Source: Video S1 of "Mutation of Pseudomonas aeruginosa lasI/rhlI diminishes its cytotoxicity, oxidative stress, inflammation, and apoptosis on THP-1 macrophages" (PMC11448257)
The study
The authors delete the quorum-sensing signal synthase genes lasI and rhlI in P. aeruginosa PAO1, complement them, and compare the strains' biofilm formation, motility, virulence factors and effects on human THP-1 macrophages.

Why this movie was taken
It is one of five motility recordings, one per strain. This one is the parent strain PAO1, with both genes intact, in LB liquid medium; no macrophages are present. Single panel, inverted microscope, 60x phase contrast objective. No fluorescent marker is described, so the green is probably only a display colour. Imaris tracked the bacteria automatically in 2D. The coloured lines are tracks, coloured by time (bar at lower right, blue early to red late); full tracks are already drawn in the first frame. The magenta circles are not explained; they probably mark bacteria detected in the current frame. 51 frames, stated as 0.153 s apart, about 7.8 s in all; a clock is printed. Scale bar 15 µm.

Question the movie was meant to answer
How do PAO1 bacteria move in liquid medium, in speed, path shape and displacement?

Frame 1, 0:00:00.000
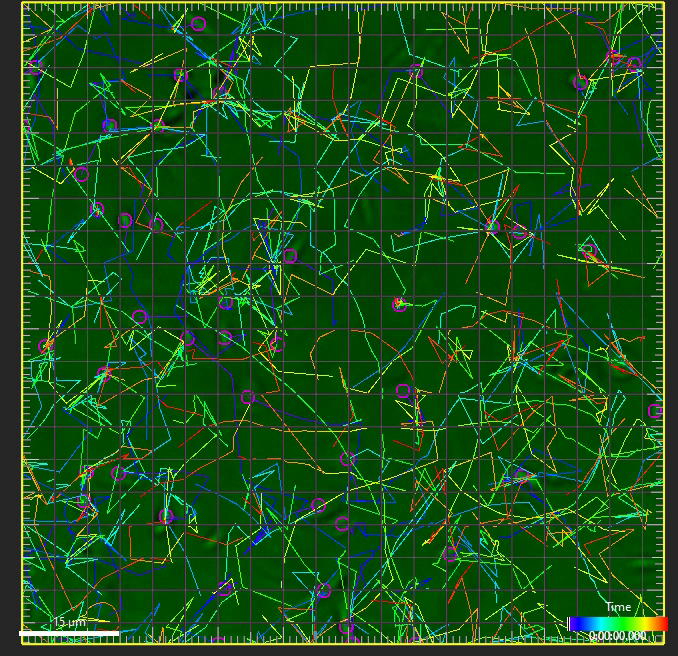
These are PAO1 cells, rod-shaped bacteria that normally swim with one polar flagellum. A rotary motor powered by ion flow across the inner membrane turns it; in other work, switching the direction of rotation makes the cell back up, pauses barely change its heading, and chemotaxis signalling lengthens or shortens both rotation senses alike instead of biasing one (PMC4817248). Type IV pili pull cells along surfaces far too slowly to matter over 7.8 s. This parent strain keeps lasI and rhlI, so it can make the signals 3-oxo-C12-HSL and C4-HSL, which act through LasR and RhlR. It is the reference for asking whether losing those signals alters movement.

At time zero a few dozen marks are scattered singly through the medium, with no obvious aggregate. Some bodies are blurred, as expected if cells occupy different depths, and a few are stretched to about 6 µm, twice the usual length, probably because fast cells smear during the exposure. The predrawn tracks preview a mixed population: some paths arc across tens of micrometres, suggesting active swimming, while others fold into tight zigzags, perhaps from reversals or cells held at the glass. A cell swimming at a typical 30–50 µm/s would cover 5–8 µm between frames, so some sharp corners may be links between different cells.

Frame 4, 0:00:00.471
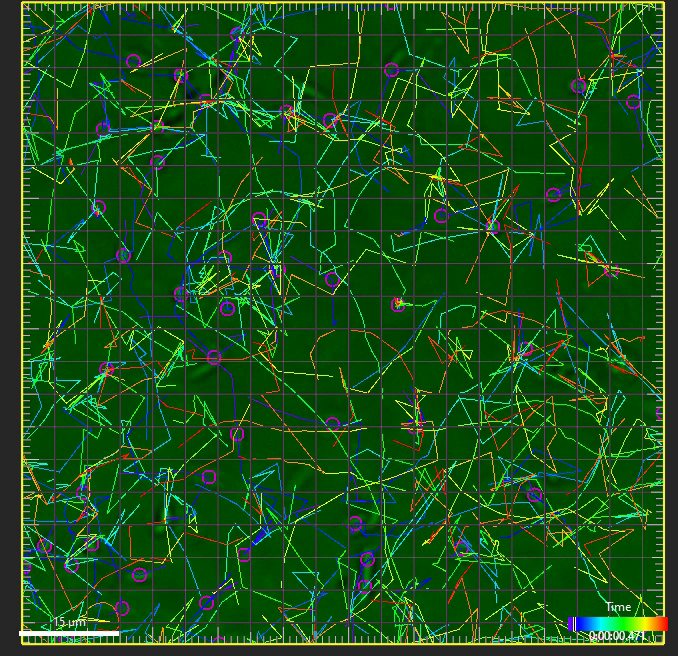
Within half a second the population splits into swimmers and cells going nowhere. One cell below the centre-left covers about 13 µm along a gently bending path at roughly 26–31 µm/s. It never backs up, so its motor probably turned one way throughout, driven by proton flow through the MotAB and MotCD stators. Its neighbour also swims steadily, at 27–32 µm/s; the sharp veer in that drawn track comes from a first link to a different, slower cell. Below the centre, a sharp body 8–9 µm long, about three times the usual length, swims at 11–21 µm/s; it is probably a chain of undivided cells or a filament.

The fastest cells are largely missed. Near the bottom edge one, smeared into a streak, crosses about 30 µm in 0.47 s (55–71 µm/s), and another unmarked cell swims at 43–45 µm/s, so tracking favours slower swimmers.

Compact bodies in the upper left do not move and are probably stuck to the glass. The mark on a tight knot of track right of centre also stays, but no clear rod lies under it, so it may not be a cell. Such rapid differences cannot reflect new quorum-sensing transcription.

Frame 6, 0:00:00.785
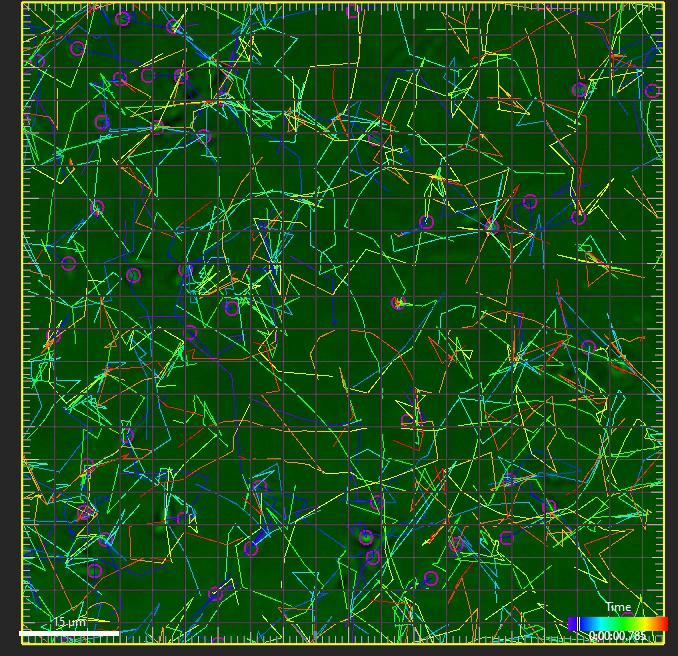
The population stays mixed over these 0.31 s, and swimmers pass one another without stopping. Below centre-left two cells cross, one at 31 then 23 µm/s and the other at about 32 µm/s, under a single shared mark. That sharing makes one marked step look like 43 µm/s and the next like a near stop, so neither motor need have paused. Another cell just left of centre keeps a nearly straight diagonal course at only 15–18 µm/s, as expected if its flagellar motor turns steadily against a heavier load or its path is partly vertical.

Right of centre, a mark moves about 6 µm one way, then 2–3 µm back, which would fit a motor reversal, the polar flagellum switching from pushing to pulling. The cell itself does not turn round: it swims on unmarked at 35–39 µm/s while the mark passes to a fainter cell behind it. A similar zigzag nearby lies on a blurred cell too faint to judge. Near the centre, a mark steps about 7 µm sideways and is lost, while the smeared cell it had marked runs on at 50–60 µm/s. Wrong links can therefore create both stops and reversals here.

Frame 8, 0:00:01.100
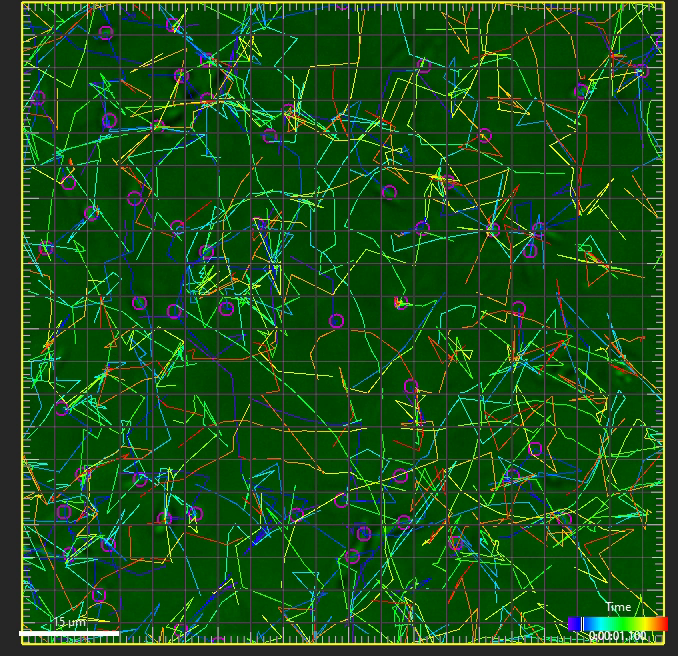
The PAO1 population is still mixed, and some of the cells followed here swim slowly. The slow diagonal swimmer left of centre, apparently the one noted earlier, keeps its course for two more steps of about 2 µm (12–14 µm/s). This fits a flagellar motor turning steadily in one direction, although tilt out of plane would lower the measured speed. Above it, a visible cell moves at about 12, then 17 µm/s and veers by roughly 45° without backing up. Contact with glass or rotational diffusion could explain the turn.

The swimmer right of centre that only seemed to reverse regains a mark and goes on the same way at 42–46 µm/s, starting to bend. Below the centre, two elongated cells 7–10 µm long press together in a tangle and then separate, each still moving, so contact alone does not bind them here.

Near the slow swimmers, one cell drifts under 1 µm in 0.31 s, little more than Brownian motion would give, so its flagellum may be idle. The compact upper-left bodies hold position, strengthening the case for attachment. One visible, stationary cell gains a mark only now, showing that detection misses non-swimmers too.

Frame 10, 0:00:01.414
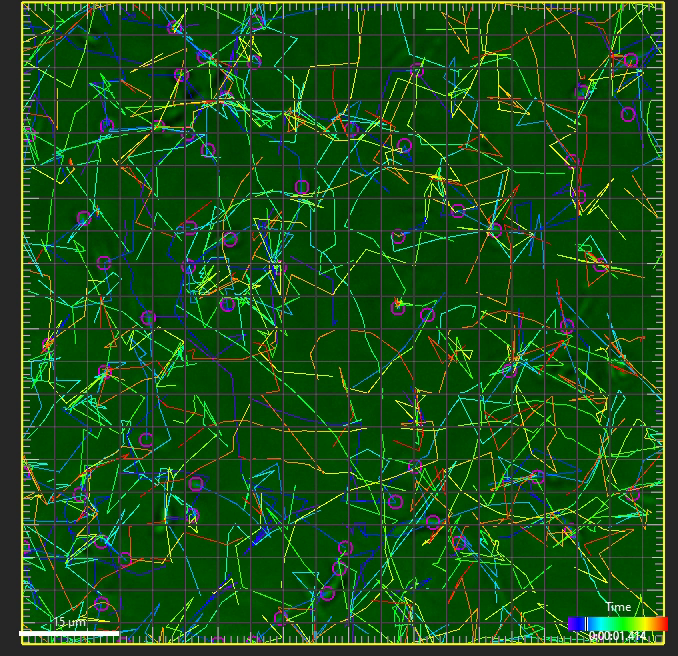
The population still divides into swimmers and near-stationary cells, and the clearest swimmers turn without losing much speed. In the upper left, one marked cell covers about 5.3 then 4.6 µm (roughly 34 and 30 µm/s), its heading swinging about 50°. Near the top centre, the swimmer that had seemed to reverse also bends by about 50°, holding 38–39 µm/s. Their flagella probably kept driving them throughout, with drag near glass bending the runs. Another apparent swimmer moves at about 50 µm/s, then turns sharply and slows to 30 µm/s. That suggests reorientation, but such large steps make a wrong link possible.

The upper-left bodies do not measurably move, consistent with attachment. Near the left edge, one track appears to jump about 5.6 µm to a cell already visible nearby but unmarked one frame earlier, so that burst of speed is probably false. Below centre, several marks lie along one sharp, curved body about 9 µm long. It is one of the two elongated cells that had touched, counted repeatedly, and it goes on swimming slowly with a changing bend.

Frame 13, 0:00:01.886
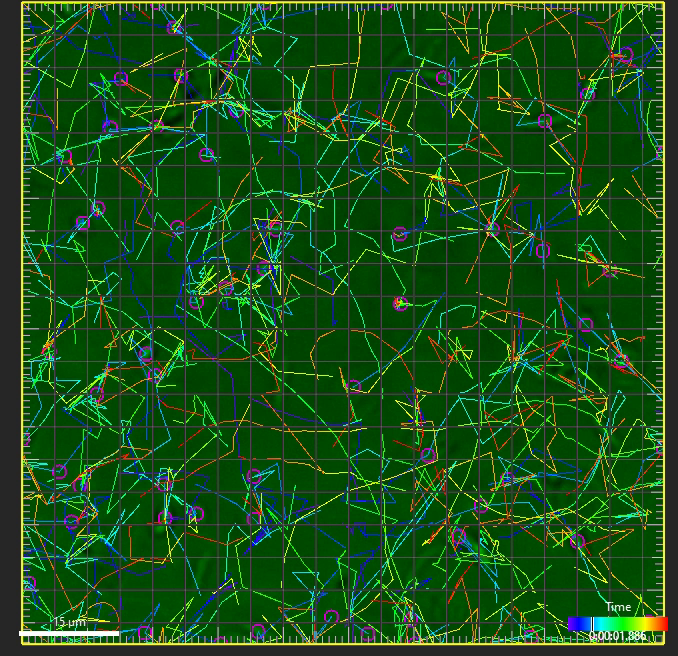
The PAO1 cells keep their split, and two swimmers near centre-left show how differently cells in one population can move. One covers about 4.7, 5.5 and 3.7 µm per step (roughly 24–35 µm/s) on a smoothly bending course, as expected from a flagellum driving it continuously. The other moves at about 14 µm/s and then 21 µm/s while its heading swings round in an arc. Rotational drag near glass could curve both, although their paths come close enough at the last step for identities to be swapped. Further left, a third cell moves steadily one way at 9–16 µm/s, probably with its motor heavily loaded or its path tilted out of plane.

The swimmer near the top centre bends through a further 100° or so at 30–39 µm/s, always turning the same way, which drag near glass explains better than random reorientation. Left of centre a smeared cell runs almost straight for 23 µm in 0.31 s, about 72 µm/s, and its mark is lost midway. The elongated cell below centre keeps swimming at 15–20 µm/s in sharp focus although its marks thin out, so losing a mark does not mean that a cell has left.

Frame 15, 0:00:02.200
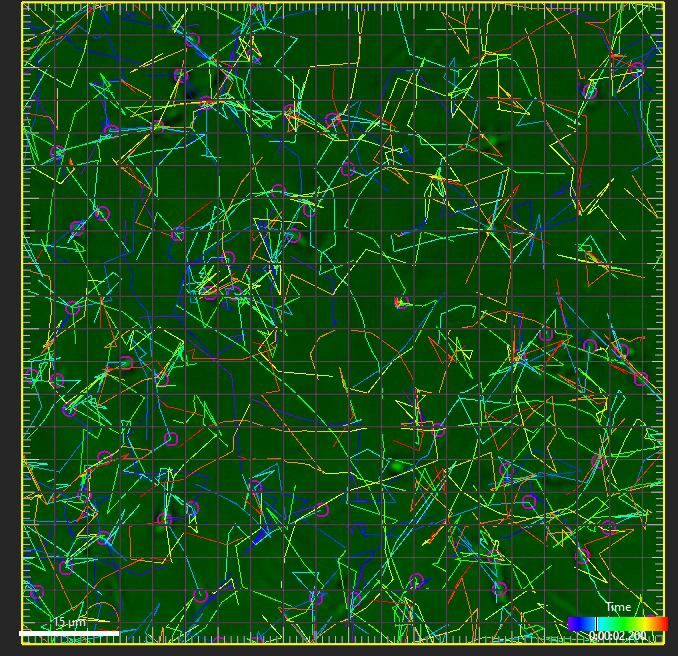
The PAO1 swimmers hold their speed but differ in it, which fits a flagellar motor turning steadily in each cell. Near the left side, one marked cell covers about 5 µm in each of two steps (31–32 µm/s), bending only about 10°. Just above it, a visible cell body moves the same way twice at only 8, then 13 µm/s; its motor may be more heavily loaded, or part of its path may be vertical.

In the upper right, a bright body swims about 4 µm per step (27 µm/s) and veers by roughly 30° without slowing, so a motor reversal is unlikely. Its mark is lost at the last step just as another swimmer crosses it; both bodies remain visible. The crossing cell is the one that had been curling round: it has now turned through more than 200° in one sense at about 40 µm/s, so a single motor direction under steady drag from nearby glass is the simplest reading. Track displacement and duration would underestimate such runs.

The upper-left bodies shift under 0.2 µm in 0.31 s, less than a free cell would usually diffuse, favouring attachment over an idle motor in free liquid.

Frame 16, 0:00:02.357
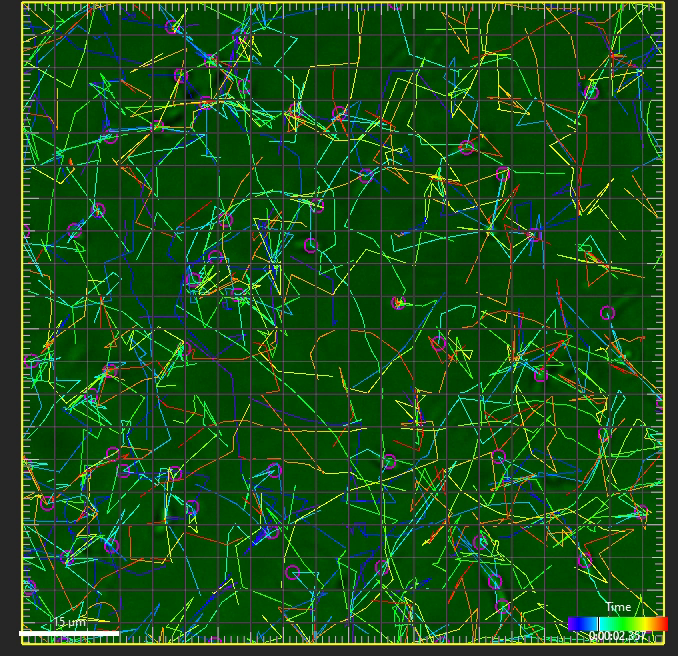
The PAO1 population keeps its mix of propelled and held cells over this 0.16 s step, with nothing to suggest a coordinated response. A cell left of the bottom centre advances about 4 µm (25 µm/s), consistent with its flagellar motor still turning. Near the centre, three marks become two: one pairing gives steps of 5–6 µm (33–40 µm/s), while another gives much slower ones, so these speeds depend on which cell is linked to which.

Three bodies in the upper left do not measurably move, which again favours attachment to the glass. In the lower left, one conspicuous two-lobed body, probably a stuck pair or dividing cell, stays in place but loses its mark, while another mark appears nearly 7 µm away; linking these would invent a swim of over 40 µm/s. A lost mark alone therefore does not show departure.

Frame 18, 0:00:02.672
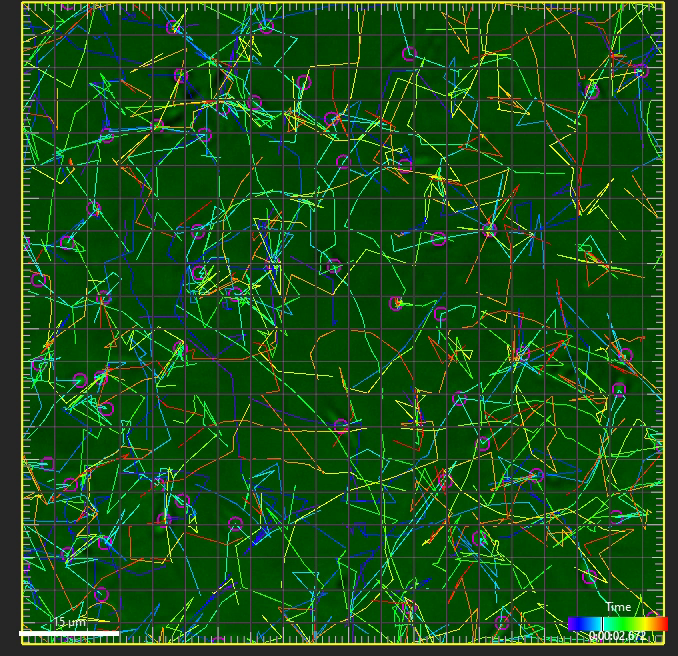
The PAO1 swimmers keep driving themselves on separate headings, with no sign of coordination. Below the centre, a visible cell covers about 3.8 then 5.3 µm (roughly 24 and 34 µm/s) and bends only about 10°, consistent with a flagellar motor turning one way; the faster second step could mean less tilt out of plane rather than more thrust. Nearer the centre, another cell runs diagonally at just 14–16 µm/s, again without backing up.

Near the bottom edge, two marks about 4 µm apart ride on one elongated body, about 9 µm long, swimming at 20–23 µm/s. It is probably a chain of cells or a filament, and it bends like a hinge as it goes. The leading mark disappears as the body reaches the boundary, so the track's end need not mean swimming stopped.

The conspicuous stationary body in the lower left regains its mark, supporting my view that it never left. It and the upper-left bodies hold position, so attachment still fits best.

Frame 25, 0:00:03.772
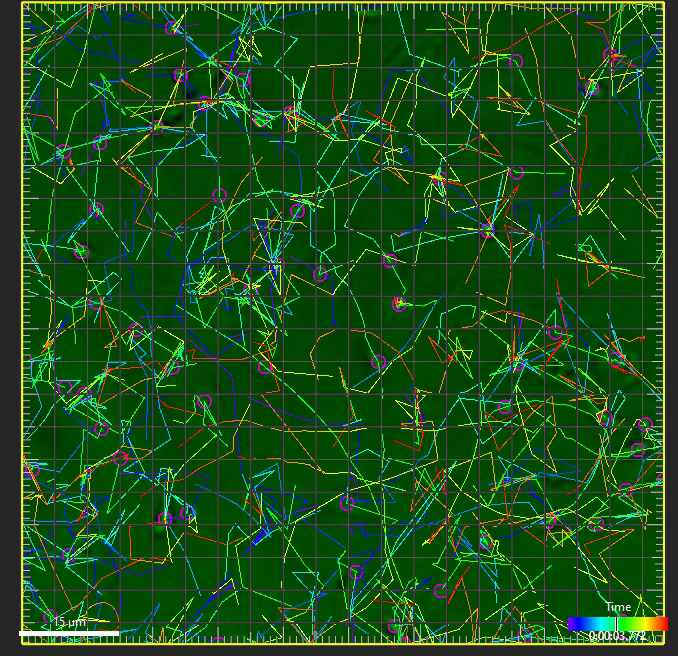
PAO1 cells go on swimming independently, and over this 1.1 s individual runs look persistent. One blurred cell below the centre loses its mark straight away, but its body carries on along a gently bending line, with marks returning on the way, until it nears the bottom edge. That covers about 39 µm in 0.94 s, near 41 µm/s, as expected from a flagellar motor turning one way while the cell lies slightly out of focus. Two smeared cells are faster still: one near the bottom edge covers 38 µm in 0.63 s and another left of centre 27 µm in 0.47 s, 57–61 µm/s, mostly unmarked. Tracking therefore cuts up or misses the quickest runs.

Near the centre, one slower cell advances about 16 µm over the full interval, mostly at 11–18 µm/s, without backing up. Such persistence makes a heavier motor load or steady tilt likelier than brief pauses.

A cell near the left side creeps only about 2.5 µm, so diffusion, slight flow or weak propulsion could explain it. The upper-left bodies and the lower-left body stay within about 0.5 µm, strengthening the case for attachment.

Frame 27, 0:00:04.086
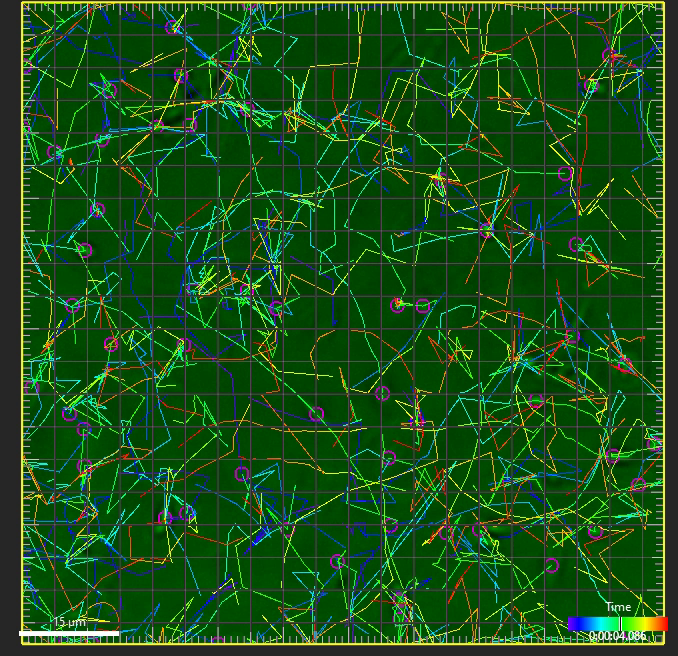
PAO1 swimmers keep propelling themselves independently while attached-looking neighbours stay put. Left of centre, one cell covers about 5.2 µm in each step (33 µm/s) and bends by less than 10°, as expected if its flagellar motor turns one way throughout. A slower cell near the centre makes about 12, then 17 µm/s on a straight course. It is probably the slow one followed before, which again favours steady load or tilt over pauses.

Another swimmer passes within 3 µm of the fixed mark right of centre, holding its line at about 29 then 24 µm/s. The fixed mark vanishes as the swimmer passes, then returns within 0.4 µm of its old place. Whatever lies there is too faint to call a cell, but such a close encounter could let tracking swap the two identities and invent a stop or restart.

In the upper right, a mark vanishes for one frame and reappears 7 µm ahead, on the predrawn track. The average would be 23 µm/s if this is one cell. The upper-left and lower-left stationary bodies do not measurably move.

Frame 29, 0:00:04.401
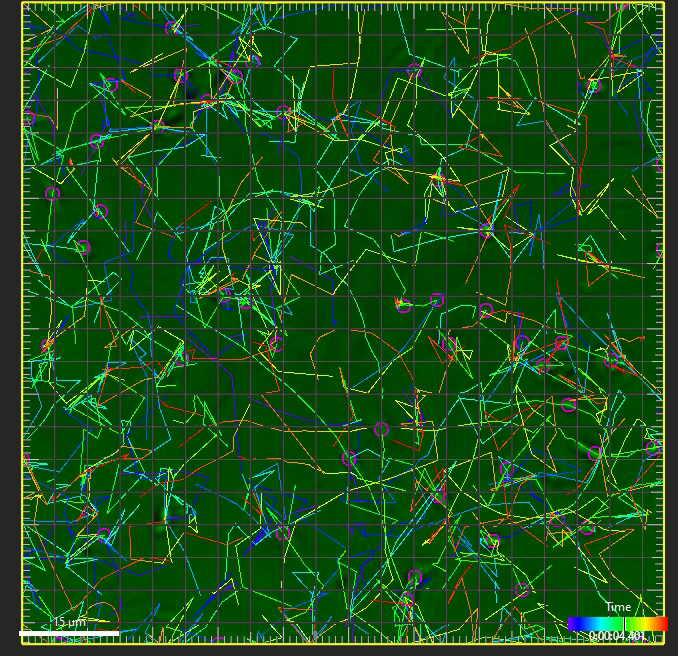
PAO1 cells still swim independently, and the runs that can be followed bend but do not back up. The swimmer left of centre, moving at about 33 µm/s before, slows to roughly 28 and then 25 µm/s while turning only about 10°. A flagellar motor still turning one way but meeting more drag near the glass would do this, and so would the cell tilting out of plane.

Near the centre, probably the same slow cell as before runs straight at about 20, then 15 µm/s. To the right, one cell keeps its line at 14–18 µm/s, while a clearly visible one glides at only 8–10 µm/s, still much too fast for type IV pili.

Below the centre, two swimmers cross beside a nearly motionless cell and carry on at 28–37 µm/s, so close passage does not stop them; near the bottom edge a second elongated body about 9 µm long swims slowly in. The upper-left bodies do not move, and the lower-left body remains visible after losing its mark. The fixed mark right of centre shifts about 1 µm, within the scatter expected for something so faint, so it says nothing about a cell pivoting or letting go.

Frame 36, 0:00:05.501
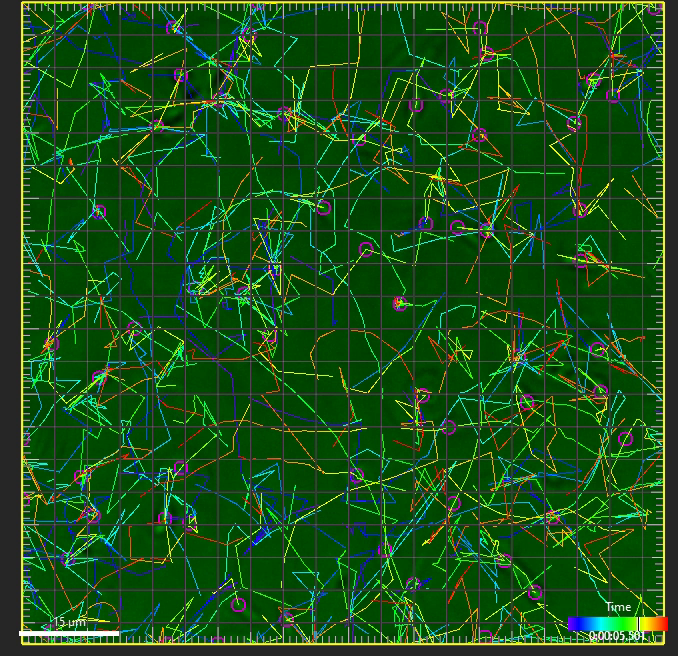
PAO1 cells go on swimming independently, and persistent runs separate path shape from speed. The swimmer left of centre speeds up again to about 35 µm/s and covers another 22 µm in the first 0.63 s, nearly straight, making about 55 µm net in 1.7 s. Just below the centre, a slower cell heads almost straight for about 18 µm in 1.1 s, holding 15–20 µm/s with net displacement nearly equal to path length. Steady one-way flagellar rotation explains both well, without needing frequent reversals or pauses, although any reversal shorter than a frame would be missed. The regained speed argues that the earlier slowing was drag or tilt, not a failing motor.

Another fast cell left of centre appears to cover about 14 µm in the 0.47 s before 5.50 s (30 µm/s), its heading bending about 45°. Drag near the glass or rotational diffusion could do this without a motor switch. On the right, another keeps a nearly straight line at 10–12 µm/s, so directional persistence does not require high speed.

The upper-left and lower-left stationary bodies still hold position.

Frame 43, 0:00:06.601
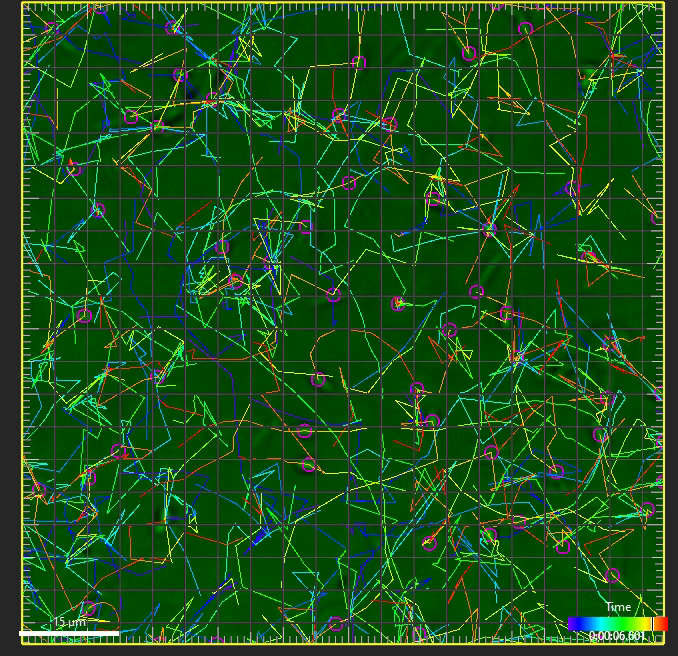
PAO1 cells still swim independently, and neighbouring runs differ more in speed than in straightness. Below the centre, one cell advances almost straight for about 22 µm in 1.1 s, averaging 20 µm/s without backing up, as expected if the flagellar motor turns one way. The run passes another cell's zigzag and its drawn track breaks there. Just beneath it, a visible cell covers only about 7 µm in the same direction (6–7 µm/s). A heavily loaded or weakly driven motor is likely; flow is not, because non-swimming cells nearby drift by less than 2 µm in a second.

The fastest cell here is almost entirely unmarked: smeared into a streak, it sweeps from the bottom edge past the centre along a wide arc, about 56 µm net in 0.94 s, or 50–72 µm/s.

The upper-left and lower-left bodies hold position. Another cell right of centre stays within about 0.5 µm although long track spokes meet at it. Its body is clearly visible, so it is probably held at the glass, and some spokes may be passing swimmers wrongly linked to it, exaggerating turns and reversals.

